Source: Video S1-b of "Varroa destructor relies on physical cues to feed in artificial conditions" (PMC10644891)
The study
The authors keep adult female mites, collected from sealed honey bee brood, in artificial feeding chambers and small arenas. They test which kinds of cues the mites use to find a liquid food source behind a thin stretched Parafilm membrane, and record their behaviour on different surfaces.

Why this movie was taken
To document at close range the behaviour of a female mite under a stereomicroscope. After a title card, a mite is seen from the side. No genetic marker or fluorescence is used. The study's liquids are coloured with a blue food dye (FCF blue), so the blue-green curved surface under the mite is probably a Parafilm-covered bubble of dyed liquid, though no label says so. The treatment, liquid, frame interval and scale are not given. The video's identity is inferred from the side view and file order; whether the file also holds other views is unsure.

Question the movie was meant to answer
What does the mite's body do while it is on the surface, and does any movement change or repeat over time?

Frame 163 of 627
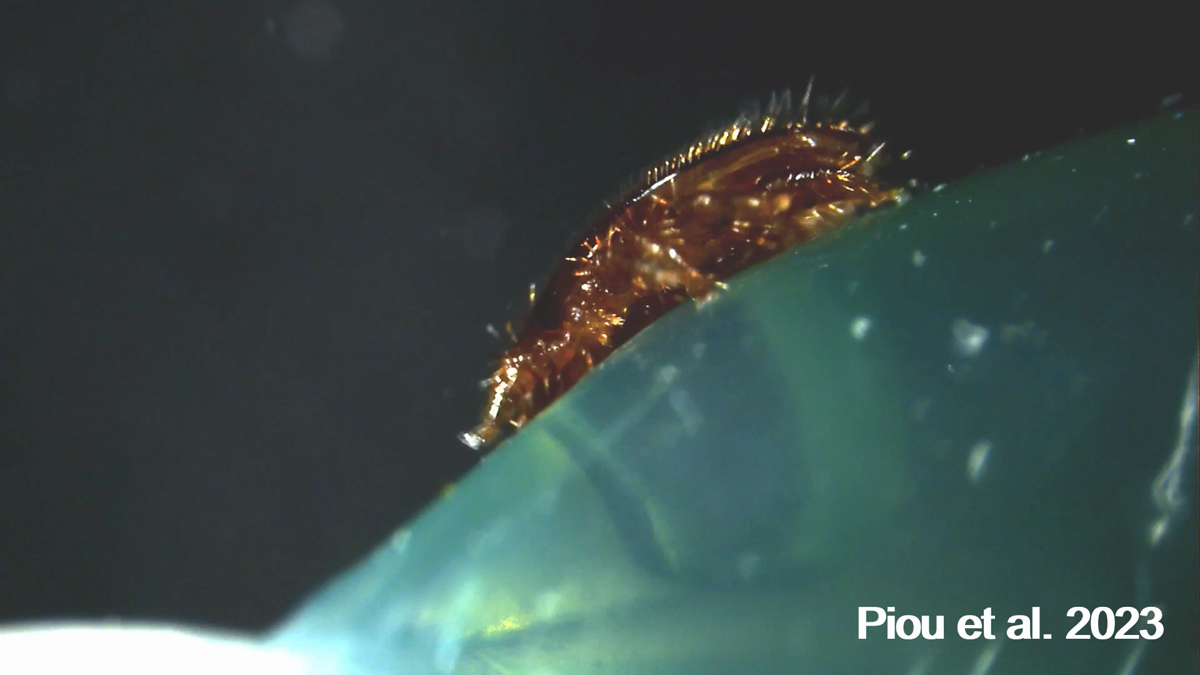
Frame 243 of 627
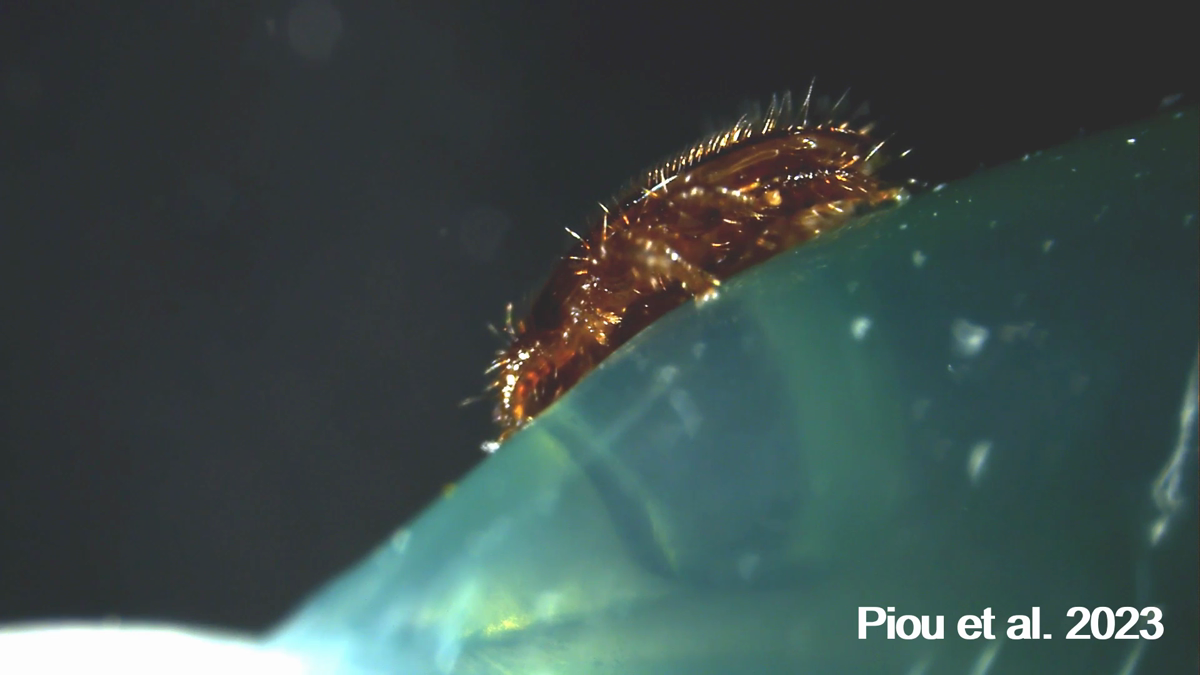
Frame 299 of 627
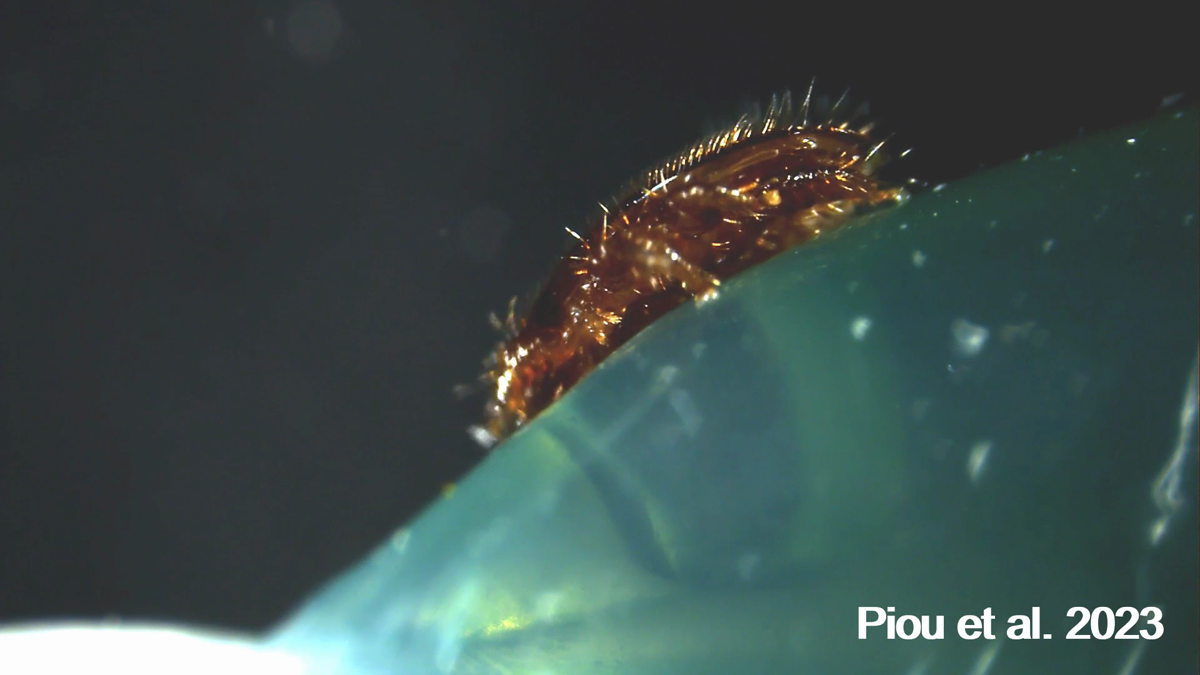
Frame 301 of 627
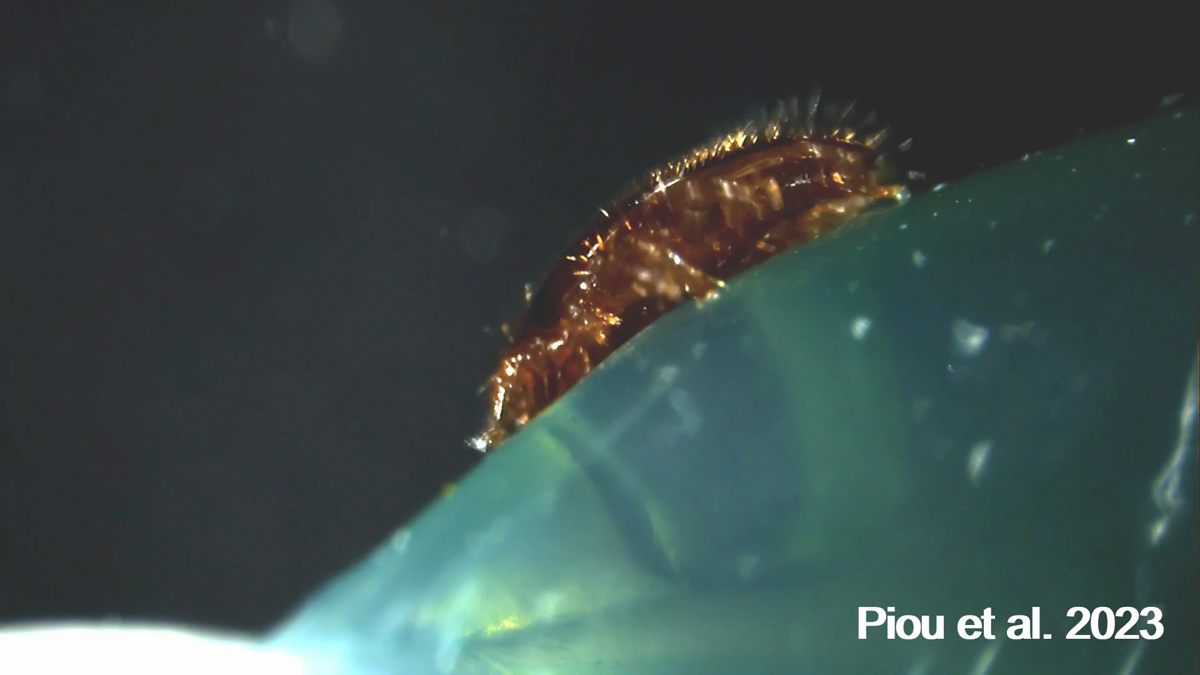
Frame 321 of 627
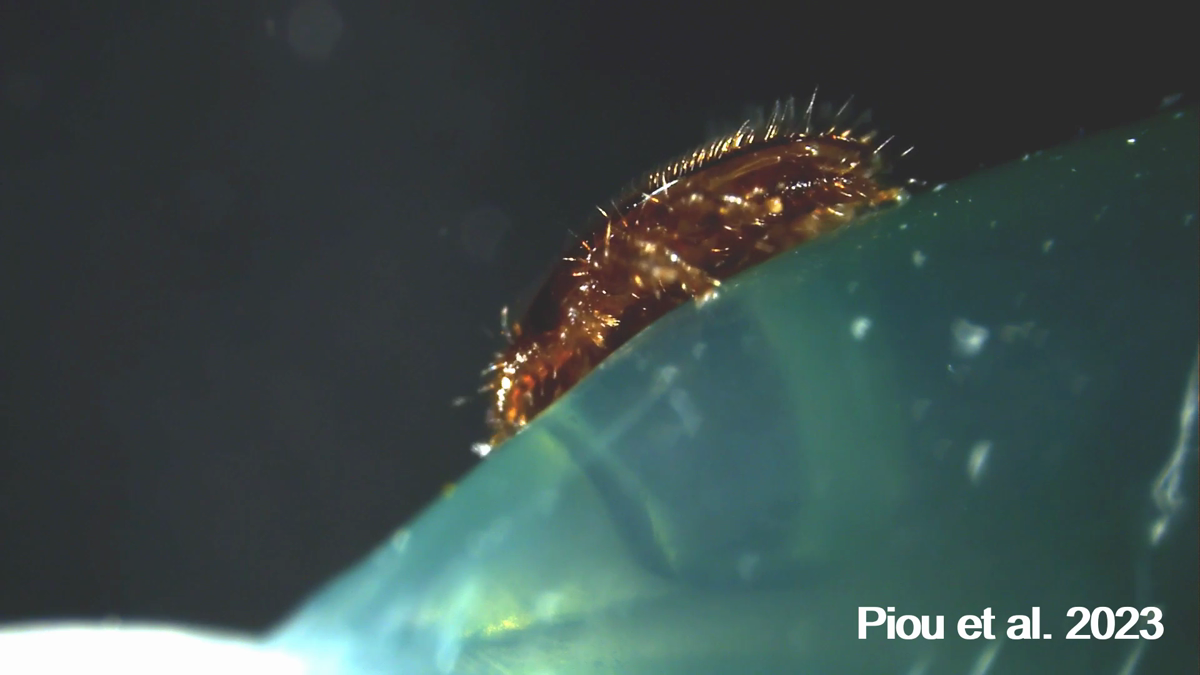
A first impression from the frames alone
The front pad creeps slowly toward the body during the 'still' holds and is thrown forward again around strokes: a possible sawtooth of grip creep and reset. The notes call the long holds motionless, but the close-ups side by side suggest a slow movement. After a reset (frames 179, 305, 394, 511) the pad is large, bright and farther forward. Late in the holds (269-287, 448, 483-507, 591-609) it is thinner, closer to the body, the front bristles are more fanned, and an orange gleam beside the leg base is often stronger. A front-leg swing or a stroke with forward shift then restores the outer position (299-305, 387-394, 453-455, 507-511), and a swing starts at 627 after the longest late hold. Inference: slow flexor contraction or sliding of the soft pad shortens the leg's reach on the sloping film until the grip is renewed. That would work like a relaxation oscillator, with strain or slip setting when movements occur instead of a fixed clock. The shift is small and read by eye, so it needs tracking.

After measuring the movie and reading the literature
Mite's front legs flick out, then settle back
In one Varroa mite filmed from below, a front leg swung out in 9 of 10 brief body pulses and then glided back to rest while the six planted feet hardly moved, so a similar slow movement seen from the side is probably a settling leg and not a slipping grip.

What could not be tested comes first. In the side view I cannot measure whether the front pad touches the film during the holds, and that it belongs to leg I is inference. The case against slip rests largely on another clip, perhaps another mite.

The first reader's movement is real. In four of four long holds the pad moves 4.7 to 8.5 px toward the body, while film marks move 0.2 px or less, and throws send it back out. Three short intervals show no clean sawtooth.

The proposed mechanism, creep of a gripping pad to a release point, is not supported. In three of four holds 82-94% of the travel is over within 20 frames; the fourth, 391-451, is slow and does not fit. Pad position before nine throws matches random times (p=0.46), though nine events would miss a weak effect. Small positive slopes late in the holds leave room for some residual creep.

The ventral clip shows what legs do. In one mite the right foreleg swings out in 9 of 10 body pulses, more than shifted pulse times would give (p=0.014), and none of its nine throws lacks a pulse. It settles exponentially in 2.5 to 8 frames. Of six planted pads, four move 0.4 px or less at every pulse; two reach 1.1 px. Once the foreleg stopped part-way and finished its return after the next pulse, as if braked by contact (inference).

The side view agrees in part. Six of ten foreleg throws have a body stroke and six of nine strokes have a throw (p about 0.02). So the two are linked but neither requires the other. The pad rises clearly in only four of ten throws. The dorsal clip is suggestive at two pulses, no more.

A mostly free foreleg that flicks and settles fits known biology: Varroa lifts its forelegs like antennae and walks on six legs. What drives it, a motor command or a pressure surge as in arachnid hydraulic extension, is untested here.

The source paper counts pulses by zone; the text passages and Figures 1, 2, 6, S1 and S2 that I opened show no leg kinematics. The nearest opened paper, PMC10290145, gives the leg roles. What remains is a counted foreleg throw and its settling curve in one mite per view, unless the unread 2022 pulse paper already has it.

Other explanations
1. Grip creep and reset (first reader), 0.12. For: four of four long holds move inward; small positive late slopes; pad low at the film; 6 of 10 throws show no clear lift-off. Against: mid-leg tip and most ventral planted pads do not creep, most travel is early in 3 of 4 holds, pad position does not predict throws (n=9).
2. Light contact that brakes a returning foreleg (a mix), 0.08. For: ventral right foreleg stops at 125 degrees from about 289 to 325 and finishes after the next pulse. Contact there is not seen directly.
3. Whole-body sag carries the leg, 0.03. Body-mid and rear tip move 0.5 px or less in holds. Against me: the ventral body centre also relaxes after pulses.
4. Camera, film or focus drift, 0.02. Film marks 0.2 px or less; focus or glare may still affect pad area and gleam.
Driver of the swing (nested in the best explanation): a motor command for both, or a pressure throw with passive or flexor return. Undecided; 4 of 10 lateral throws without a detected stroke and 3 of 9 strokes without a throw weaken any obligatory link.

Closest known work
Nearest opened: PMC10290145, Hall et al. 2023 (passages): Varroa lifts its forelegs like antennae and walks on six legs, called anecdotal there; jolting pulses mentioned. Same: leg roles and pulses. Left as new: a foreleg throw counted against pulses (9 of 10 in one mite) and its settling time course.
PMC10644891 (passages, whole Discussion): same movies, pulse rates only.
PMC7349574 (passages): raised forelegs while walking.
PMC8046687 (passages): hydraulic limb extension in arachnids, a possible mechanism.
PMC12672789 (passages): pads and haemolymph pressure in another mesostigmatid.
PMC3102731 (passages): fluid on arachnid pads, background to slip.
PMC6520597 (searched for posture terms, nothing useful).
Not found or read: Hall et al. 2022, the original pulse description, which may already describe the legs.

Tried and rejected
Phase correlation gave drift of exactly 0.00, so film marks were template-tracked. First tracking run ran out of memory. 'Film speck R' lay on the mite, so its control was void; redone on the pad. Early ventral patches were mislabelled and redone. An injected shift of 0.7, -1.6 px in the ventral movie came back 0.87, -1.69, so tracking there is good to about 0.2 px. Pad-position threshold for throws: negative. Dorsal leg tracking: weak.
Corrected after the first hand-in: foreleg-pulse coupling, first matched by eye, was tested and is weaker in the lateral movie than I had written; planted pads move up to 1.1 px at some pulses; the pad area quoted for the last hold mixed two start frames.

